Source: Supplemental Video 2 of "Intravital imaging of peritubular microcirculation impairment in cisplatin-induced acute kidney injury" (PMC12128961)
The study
The authors use a video-rate laser scanning confocal microscope on the exposed left kidney of living, anaesthetised male mice to examine blood flow in the capillaries around the tubules after a single high dose of cisplatin (20 mg/kg, intraperitoneal), a drug that damages the kidney.

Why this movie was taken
Tubules differ in their autofluorescence, and the authors wanted to know which segment each one is. C57BL/6N mice received, by tail vein, a large dextran (FITC, 2 MDa, green) to mark blood vessels, then a small one (TMR, 4 kDa, red) to distinguish tubule segments. Blue is tissue autofluorescence. Three panels, left to right: PBS control, 48 h after cisplatin, 96 h after cisplatin. Labels give baseline or a tubule phase (S1 and S2, proximal tubule segments; CD, collecting duct) and a clock for each panel; the panels need not show the same time, and the clock's units are not stated in the available text. No scale bar is visible.

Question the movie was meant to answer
Where and when does each dextran appear in each group, and how does this relate to the tubules' autofluorescence?

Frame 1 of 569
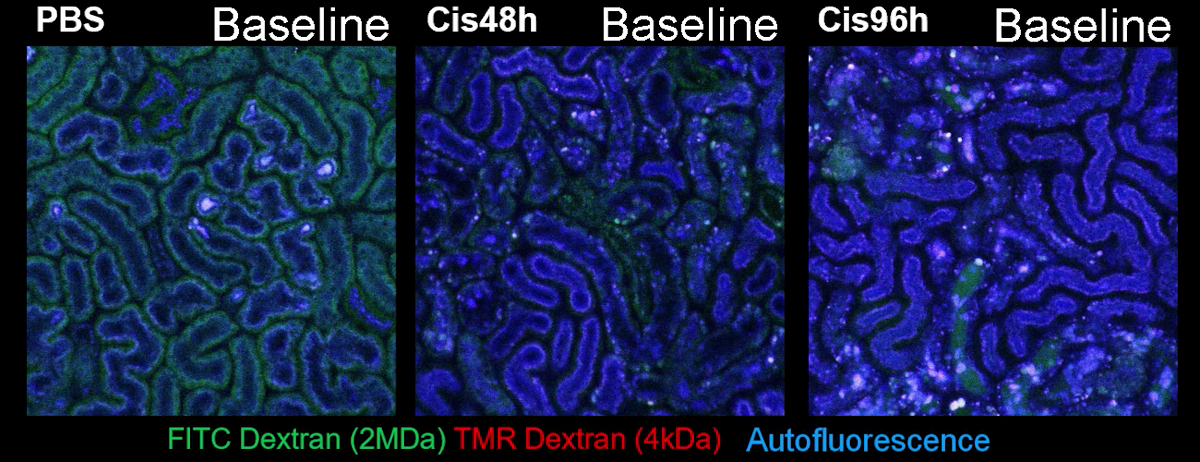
The kidney cortex here is a bed of tubules separated by peritubular capillaries. Glomeruli filter plasma into the proximal tubule, whose S1 and then S2 segments reabsorb most of the filtrate before the rest continues toward the collecting duct. The two dextrans exploit this: the 2 MDa one should stay in blood while vessels are intact, whereas the 4 kDa one should pass the glomerular filter, so its order of arrival can identify each segment. Cisplatin is known to injure proximal cells, which take it up by transporters.

At baseline neither dextran is evident: the capillary spaces are dark in all groups, so the signal in the FITC channel is probably intrinsic tissue fluorescence. In PBS, the epithelium is continuous, with a few bright deposits. At 48 h, smooth, strongly autofluorescent tubules lie beside dimmer ones with ragged interiors and bright granules, so injury appears patchy. At 96 h, intact-looking tubules border regions crowded with bright, clumped material, and one elongated profile is filled with FITC-channel signal, possibly a cast. The clumps may be lysosomes, dying cells or shed debris. Whether the spared and damaged tubules are different segments cannot be judged until the small dextran passes.

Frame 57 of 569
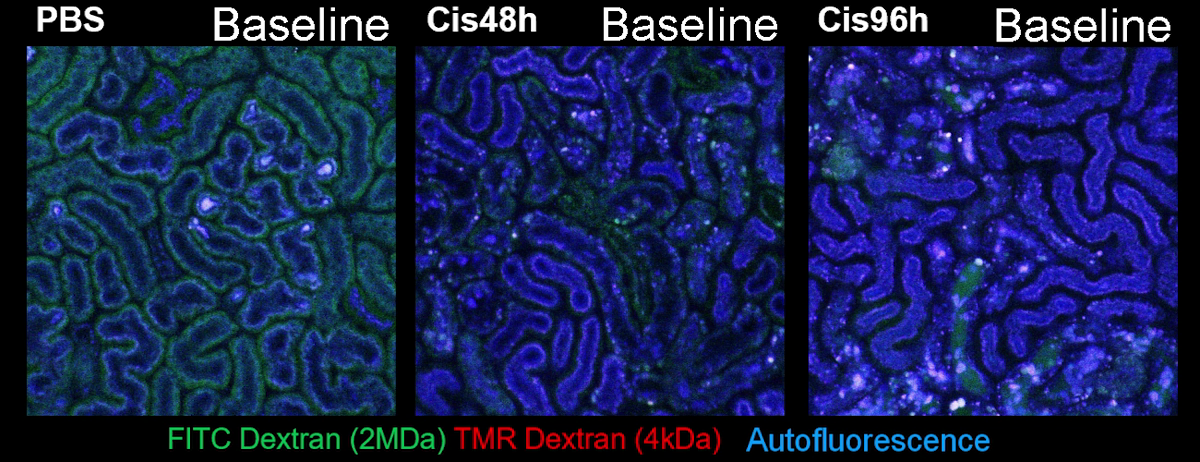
The kidney stays at baseline in all three groups. Neither dextran has reached the capillaries, which remain dark between the tubules, and no tubule lumen has gained TMR signal. The FITC-channel signal along the PBS tubules and inside the elongated profile at 96 h is also unchanged, which fits its being present before this labelling, as intrinsic fluorescence or retained material, rather than arriving dextran.

The bright granules and clumps in the injured tubules keep their places at 48 h and 96 h. That would suit material held inside cells or lodged in blocked lumens, but the baseline may be a held image, so their stillness is weak evidence about tubular flow. This pattern is the reference against which the later filling of vessels and tubules can be read.

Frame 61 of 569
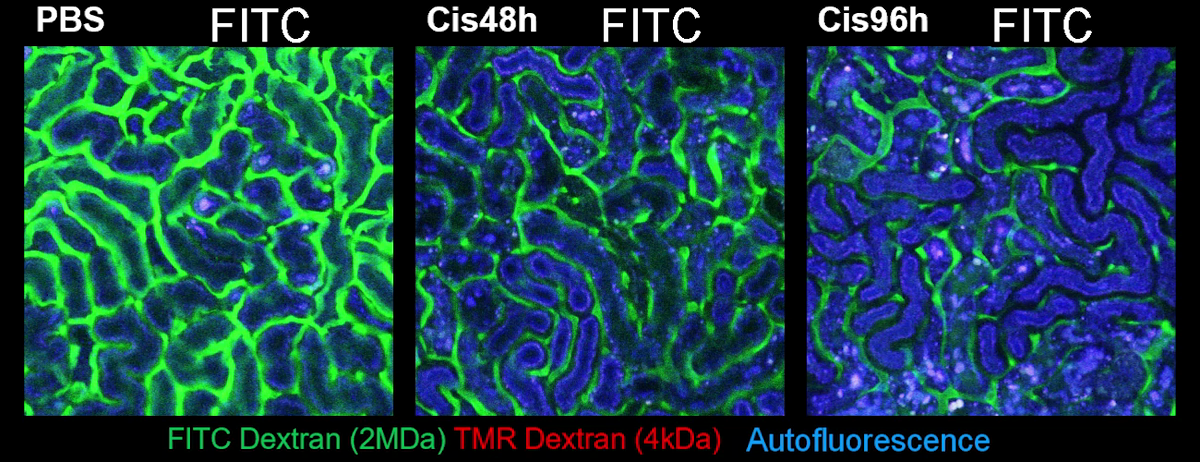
The 2 MDa dextran now circulates in the peritubular capillaries, turning the spaces that were dark at baseline into a map of plasma-filled vessels. In PBS kidney the capillaries form a broad, nearly continuous mesh around almost every tubule, with dextran over about 38% of the field. At 48 h the mesh persists over about 25%, but many vessels look thinner and label unevenly. At 96 h it is sparser still, about 14%, with dark gaps even between smooth, intact-looking tubules, so poor filling is not confined to the debris-rich areas.

Those gaps could include narrowed or blocked capillaries, interstitium widened by oedema, or the outer part of the epithelium where it is weakly autofluorescent; differences in dose or imaging depth could also contribute. Tubule lumens mostly stay free of new dextran, as expected if the large molecule is retained in blood, and no TMR signal has appeared, so segment identity remains open. Because the filling appears as an abrupt step between phases without a clock, it shows vascular distribution rather than arrival speed or flow rate.

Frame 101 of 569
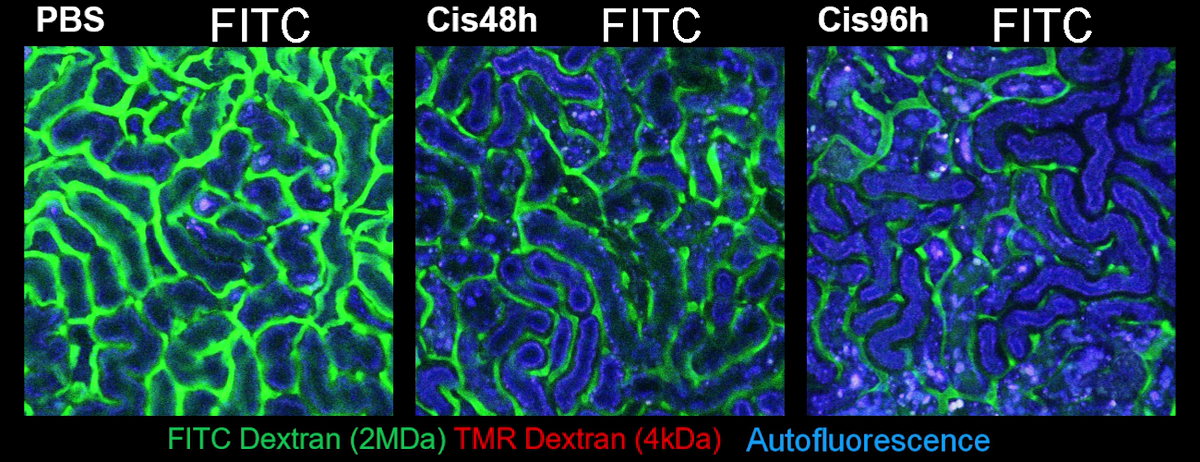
The system does not visibly change over this interval. The 2 MDa dextran stays in the same peritubular capillaries in all three groups, and TMR signal is still absent, so filtration and segment identity remain untested.

At 96 h, the dark bands bordering the smooth, autofluorescent tubules stay free of dextran, while labelled plasma lies in short vessel pieces at the junctions between tubules. The sharp boundary between these pieces and the dark bands gives no sign of widespread leakage of the large dextran into the interstitium, though slow or slight leakage could be missed. A narrow dark rim also separates the smooth 48 h tubules from capillaries that are filled, so the part of each band nearest the tubule is probably weakly autofluorescent basal epithelium. The rest could be unperfused capillaries or fluid-widened interstitium that the dextran has not entered.

The view is probably a held image, since even the fine texture inside the vessels repeats. The persistent gaps therefore cannot show that flow has stopped, nor can the steady labelling show that the capillaries retain dextran over time.

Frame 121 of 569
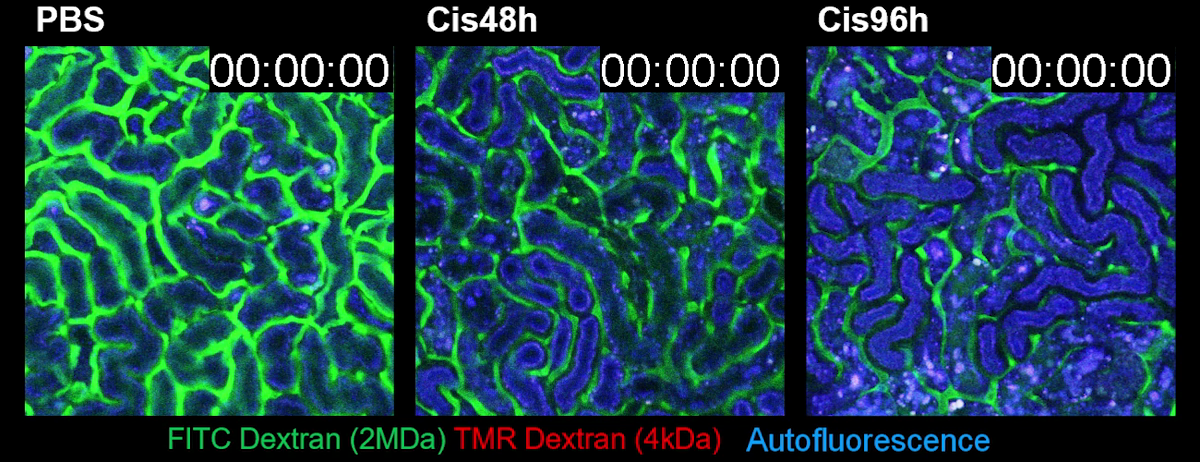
The kidney shows no visible change: the 2 MDa dextran labels the same peritubular capillaries in all three groups, and neither capillaries nor tubule lumens show TMR signal. What is new is a clock reading zero in every panel, so this is the starting state for the timed passage of the 4 kDa dextran, probably set near its injection.

With plasma already outlined, TMR signal that stays between tubules can be told from signal that enters a lumen. If filtration works, the small dextran should pass briefly through the capillaries and then enter S1 before later segments. At 48 h and 96 h, a late or missing lumen signal could mean reduced filtration, poor delivery by blood or blocked tubules. The smooth, strongly autofluorescent tubules and the debris-filled ones therefore still have no segment identity.

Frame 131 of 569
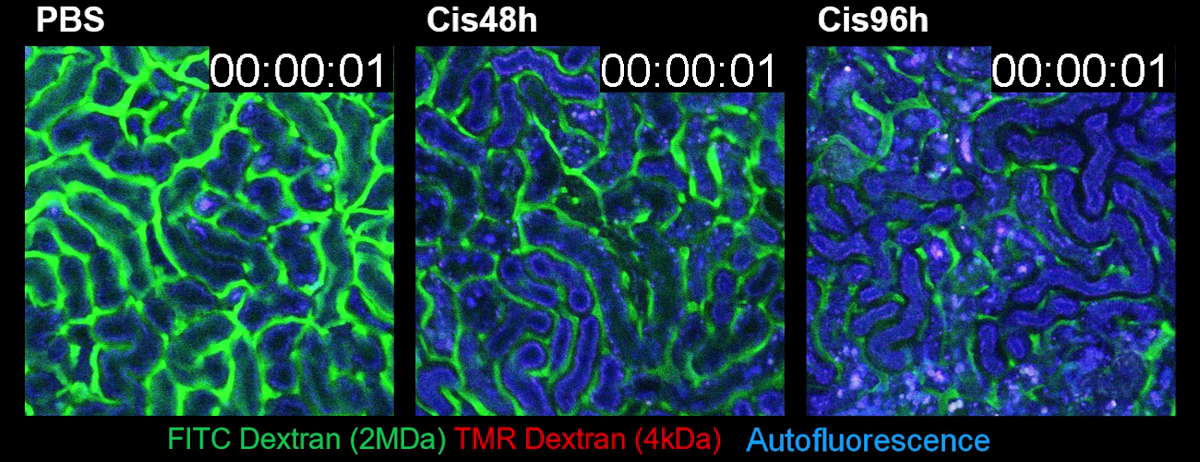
The kidneys are now in the timed sequence, but at clock reading 1 the 4 kDa dextran has not clearly arrived: neither the capillaries nor the tubule lumens in any group gain a distinct TMR signal. A few pinkish clumps stand out more among the injured tubules at 96 h. They lie in debris-rich areas that already held similar bodies, without matching signal in neighbouring vessels, so they are probably autofluorescent material brought into view rather than filtered dextran.

Tubule and capillary outlines alter together, slightly in PBS and more at 96 h, which fits the living kidney shifting in depth with breathing or pulse rather than vessels remodelling. Even so, several dark bands around smooth, strongly autofluorescent tubules at 96 h remain free of 2 MDa dextran. Their persistence through this small shift makes a chance optical plane a weaker explanation, but still does not separate absent flow, fluid-widened interstitium and dim basal epithelium. Segment identity remains open.

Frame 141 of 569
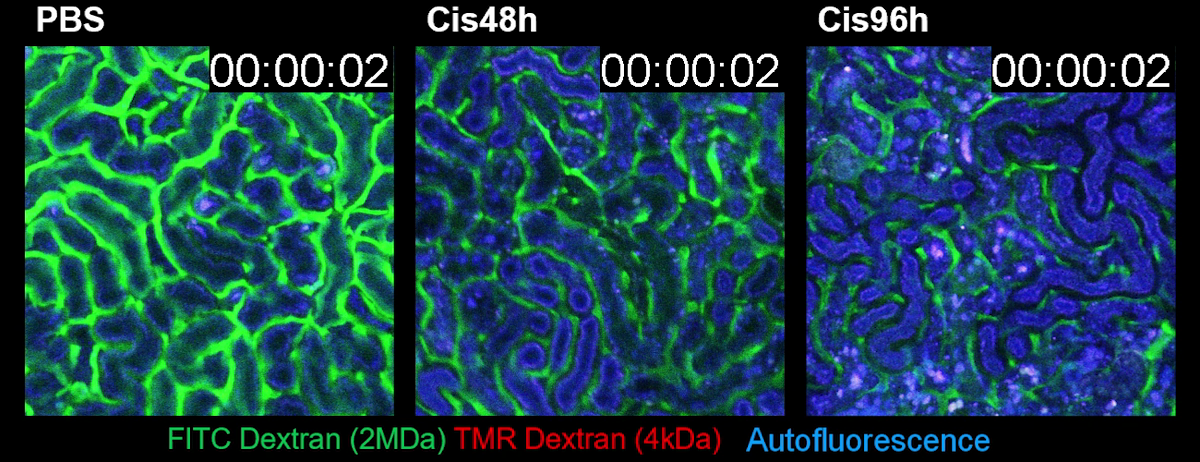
The 4 kDa dextran has still not visibly arrived by clock reading 2. No group gains TMR signal in capillaries or lumens, so delivery and filtration remain untested. The pinkish clumps at 96 h are unchanged, which fits autofluorescent material rather than incoming tracer.

The main change is at 48 h, where tubule outlines shift slightly and the labelled capillaries dim together. Because epithelium and vessels change in one step with the clock, the kidney probably moved a little in depth; plasma loss or capillary constriction need not be involved.

Across this fresh image, the granules inside the injured tubules at 48 h keep their arrangement. This is better evidence than the held baseline that they are fixed within cells or lodged in lumens, rather than being carried by fast tubular flow. At 96 h the dextran-free bands around smooth tubules also persist, but their cause is still unresolved.

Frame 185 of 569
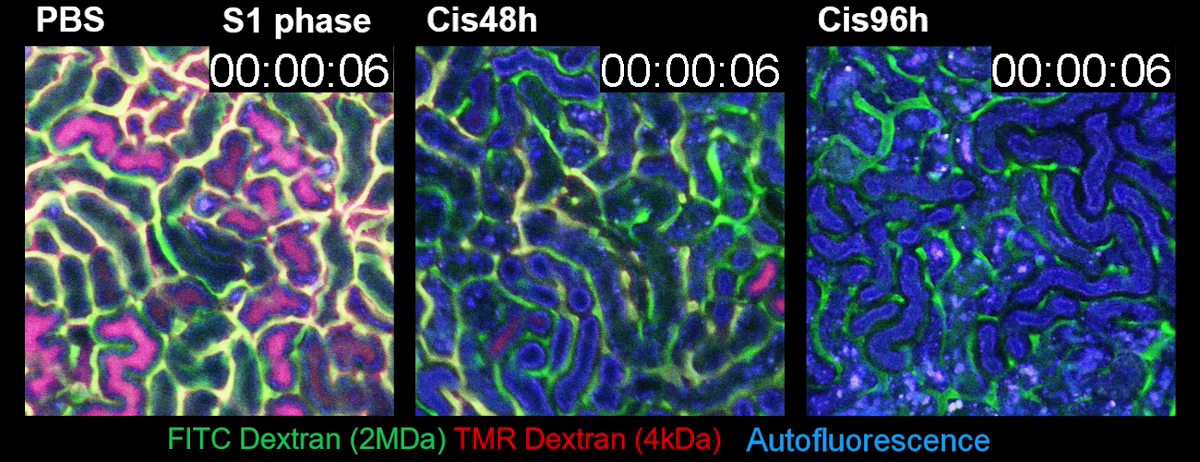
The healthy kidney is now filtering the 4 kDa dextran. In PBS, TMR joins the 2 MDa dextran in capillaries by clock 4, appears faintly in some lumens at 5 and fills them strongly by 6. Blood delivery followed almost at once by filtrate fits the movie's S1 label. Many neighbouring lumens are still dark, probably because they belong to later segments. Several filled tubules have bluish autofluorescent epithelium, while some elongated tubules with FITC-channel haze stay empty, an early hint that autofluorescence tracks segment identity. Thin TMR edges beside capillaries suggest the small dextran also escapes through their fenestrated walls.

At 48 h, capillary TMR is weaker and patchier, and only a few lumens fill, so some nephrons still filter. The smooth, strongly autofluorescent tubules mostly remain empty, as later segments or poorly supplied nephrons would. At 96 h, TMR has reached neither vessels nor lumens. This suggests delayed delivery, so filtration is not yet tested there; injection timing could contribute.

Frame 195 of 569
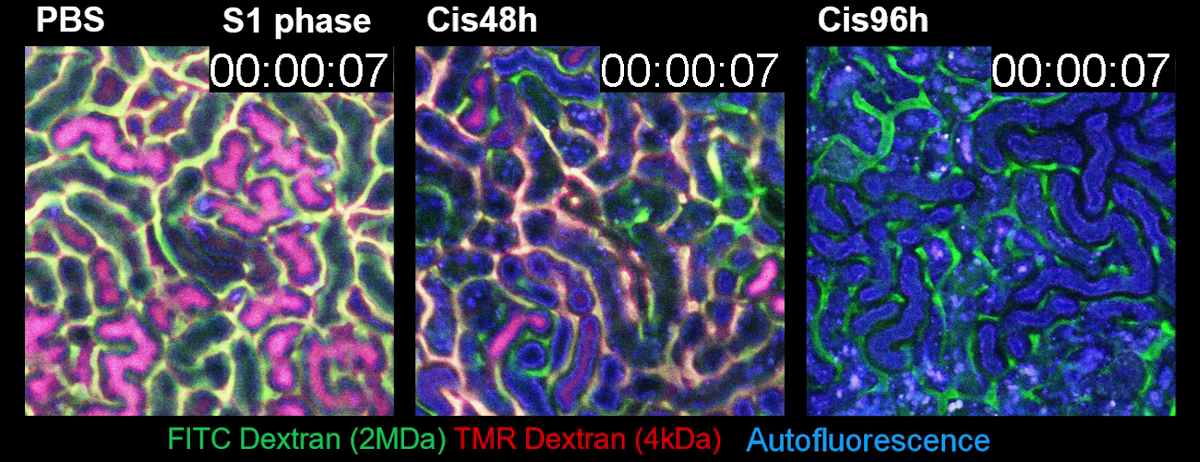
The healthy kidney is filling more of its early proximal tubules. In PBS, lumens that held a trace of 4 kDa dextran are now strongly labelled, including a large curved tubule, probably as filtrate advances and water reabsorption concentrates the tracer. The filled tubules again have bluish walls, while those with FITC-channel haze stay empty, strengthening the link between autofluorescence and segment.

At 48 h, the small dextran now reaches many capillaries strongly, later than in PBS, and several more lumens fill. Some capillaries still carry only the 2 MDa dextran beside others rich in TMR. Injection timing alone cannot explain that contrast within one field, so the vessels are not all reached at once. PBS showed a similar patchiness around its central tubules as TMR first arrived, so only a longer-lasting contrast would point to injured perfusion. Some smooth, strongly autofluorescent tubules now contain TMR, which weakens my earlier suggestion that they are later segments; slow delivery may have kept them empty.

At 96 h, neither capillaries nor lumens gain TMR, so delivery still appears delayed and filtration remains untested.

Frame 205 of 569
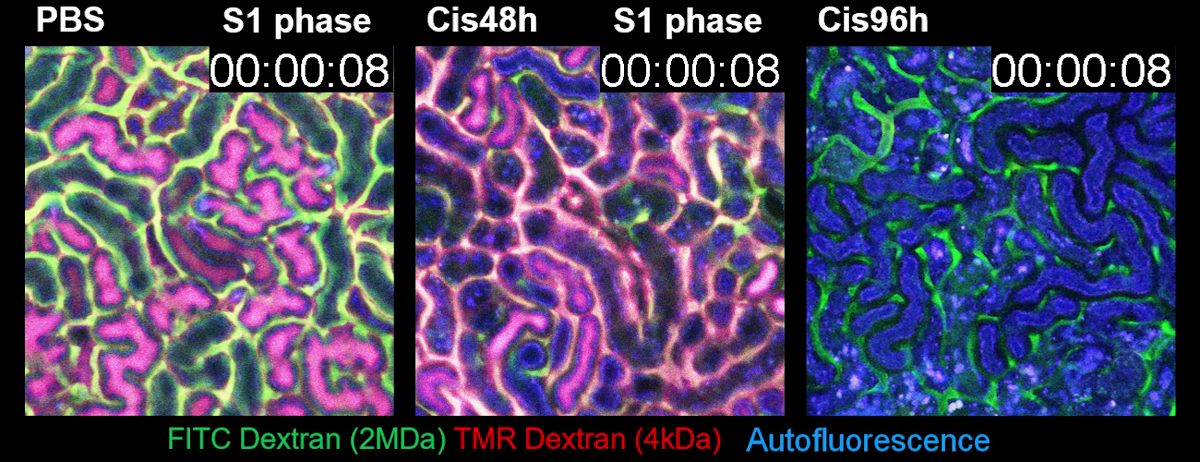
The injured kidney at 48 h now delivers and filters the 4 kDa dextran strongly in some nephrons. TMR rises in most capillaries, and several smooth, strongly autofluorescent tubules go from a trace to bright lumens at clock 8, when the S1 label appears. These tubules therefore probably include S1, and their earlier emptiness reflected slow delivery rather than later-segment identity. Neighbouring granular tubules mostly stay unlabelled; they could be later segments or nephrons with blocked or poor filtration.

Several 48 h capillaries that carried only the 2 MDa dextran now gain some TMR, so they are perfused late rather than fully blocked. A few spots still lack it, and flow there remains uncertain.

In PBS, TMR falls relative to the 2 MDa dextran in capillaries while lumens stay bright and another central tubule fills. The plasma bolus is probably passing as filtrate advances. At 96 h, the first faint TMR enters one broad vessel in the debris-rich cortex at clock 8, about four clock units after PBS capillaries, while other vessels and all lumens still lack it.

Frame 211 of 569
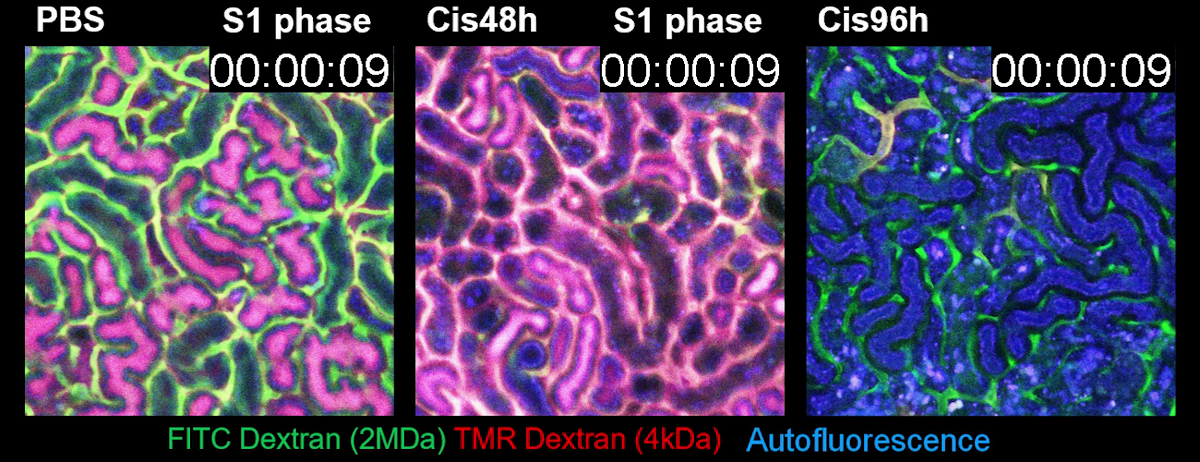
The 4 kDa dextran rises strongly in the 96 h kidney at clock 9, but only in a few vessels. The broad vessel in the debris-rich cortex, where a trace had just appeared, becomes rich in TMR, and a small branching group beside the smooth tubules begins to gain it, while most capillaries still carry only the 2 MDa dextran. Peritubular capillaries are normally fed by efferent arterioles, so these may be branches nearest the supply, or simply the better-perfused ones. Injection timing could delay the whole field but does not readily explain this selective start. Lumens remain empty, so filtration cannot yet be judged.

At 48 h, TMR rises further around the tubules, and some profiles that were empty now hold a trace, so more nephrons are receiving filtrate. One junction beside a granular tubule stays dominated by the 2 MDa dextran, suggesting sluggish exchange. In PBS, capillary TMR falls again while the central curved tubule brightens, strengthening the bolus-passage reading.

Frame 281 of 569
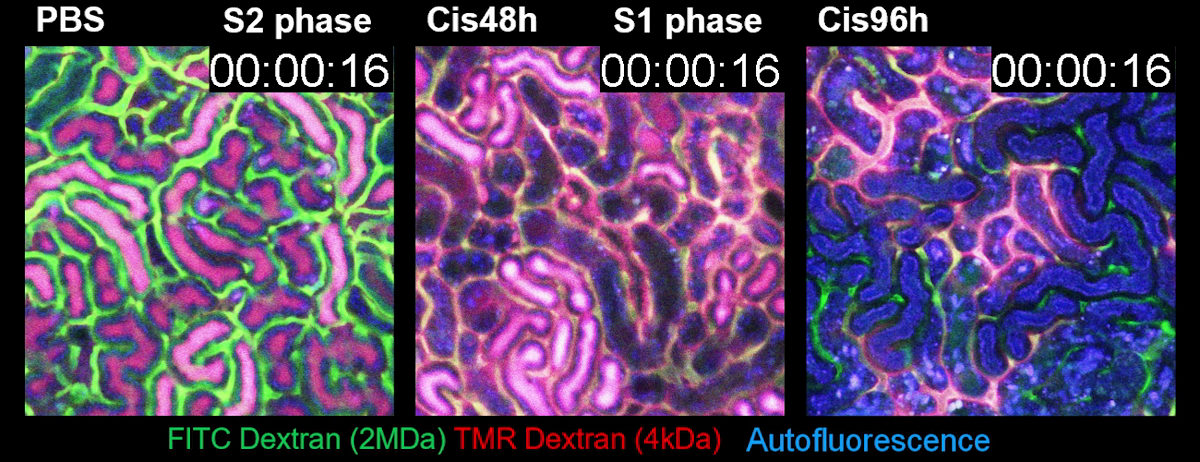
The healthy nephrons are passing their filtrate from S1 into S2. In PBS, the first-filled lumens with bluish walls fade, and the central curved tubule peaks and then dims. Meanwhile the elongated tubules with FITC-channel haze fill one after another; the S2 label appears at clock 12. They become brighter than most fading S1 lumens, probably because water reabsorption concentrates the 4 kDa dextran. This order strongly links haze-walled tubules to S2, and their late filling to position along the nephron.

At 48 h, capillary TMR falls while a cluster of smooth tubules brightens, but the label remains S1 at clock 16, so transit lags. Many granular profiles stay dark, as later segments or poorly filtering nephrons would.

At 96 h, TMR spreads from its first vessels to neighbouring capillaries and fine rims beside some tubules, perhaps entering the interstitium. Many other vessels carry only the 2 MDa dextran, supporting uneven perfusion. Lumens lack clear TMR: delivery now precedes any visible filtration here.

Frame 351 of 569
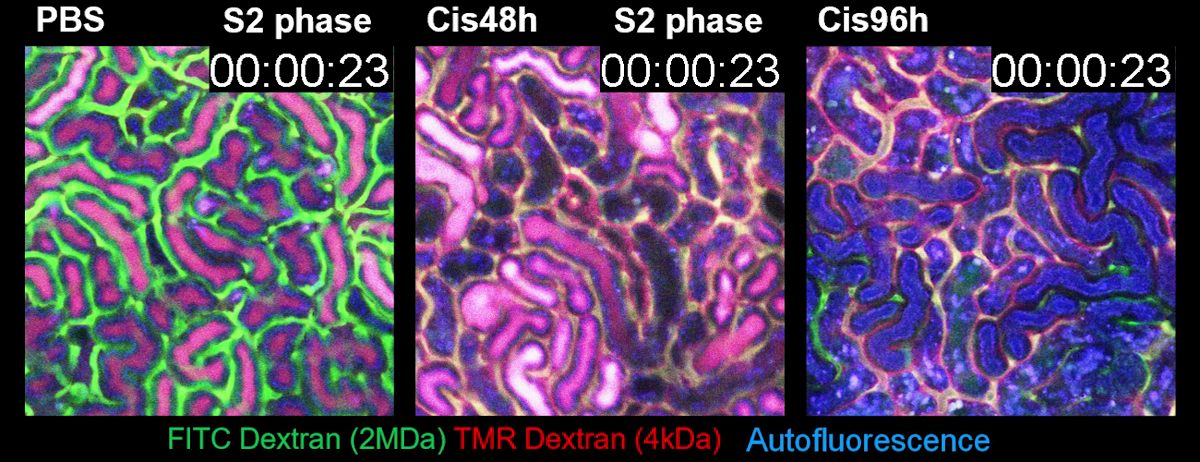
The 48 h nephrons are now passing filtrate beyond S1, but slowly. The S2 label appears at clock 18, about ten clock units after S1 compared with about seven in PBS. A broad tubule and a rounded profile brighten steadily, while in a long central tubule TMR advances from one end along the lumen, direct evidence of tubular flow. The wide lumens suggest dilation, perhaps from epithelial thinning or downstream resistance. First-filled S1 lumens are past their peak but have lost only about 30% of their signal, whereas PBS S1 lumens have lost more than half, consistent with slow clearance. Many granular, rounded profiles still exclude tracer, so late arrival explains only some of the earlier dark tubules.

At 96 h, TMR spreads as thin rims around more smooth tubules, while the first vessels lose some TMR relative to 2 MDa dextran. Some rims occupy formerly dextran-free bands, supporting small-dextran entry into interstitium there, though narrow capillaries remain possible. Lumens still lack clear TMR, so filtration remains undetected despite delivery. In PBS, S2 lumens gradually fade as filtrate moves on.

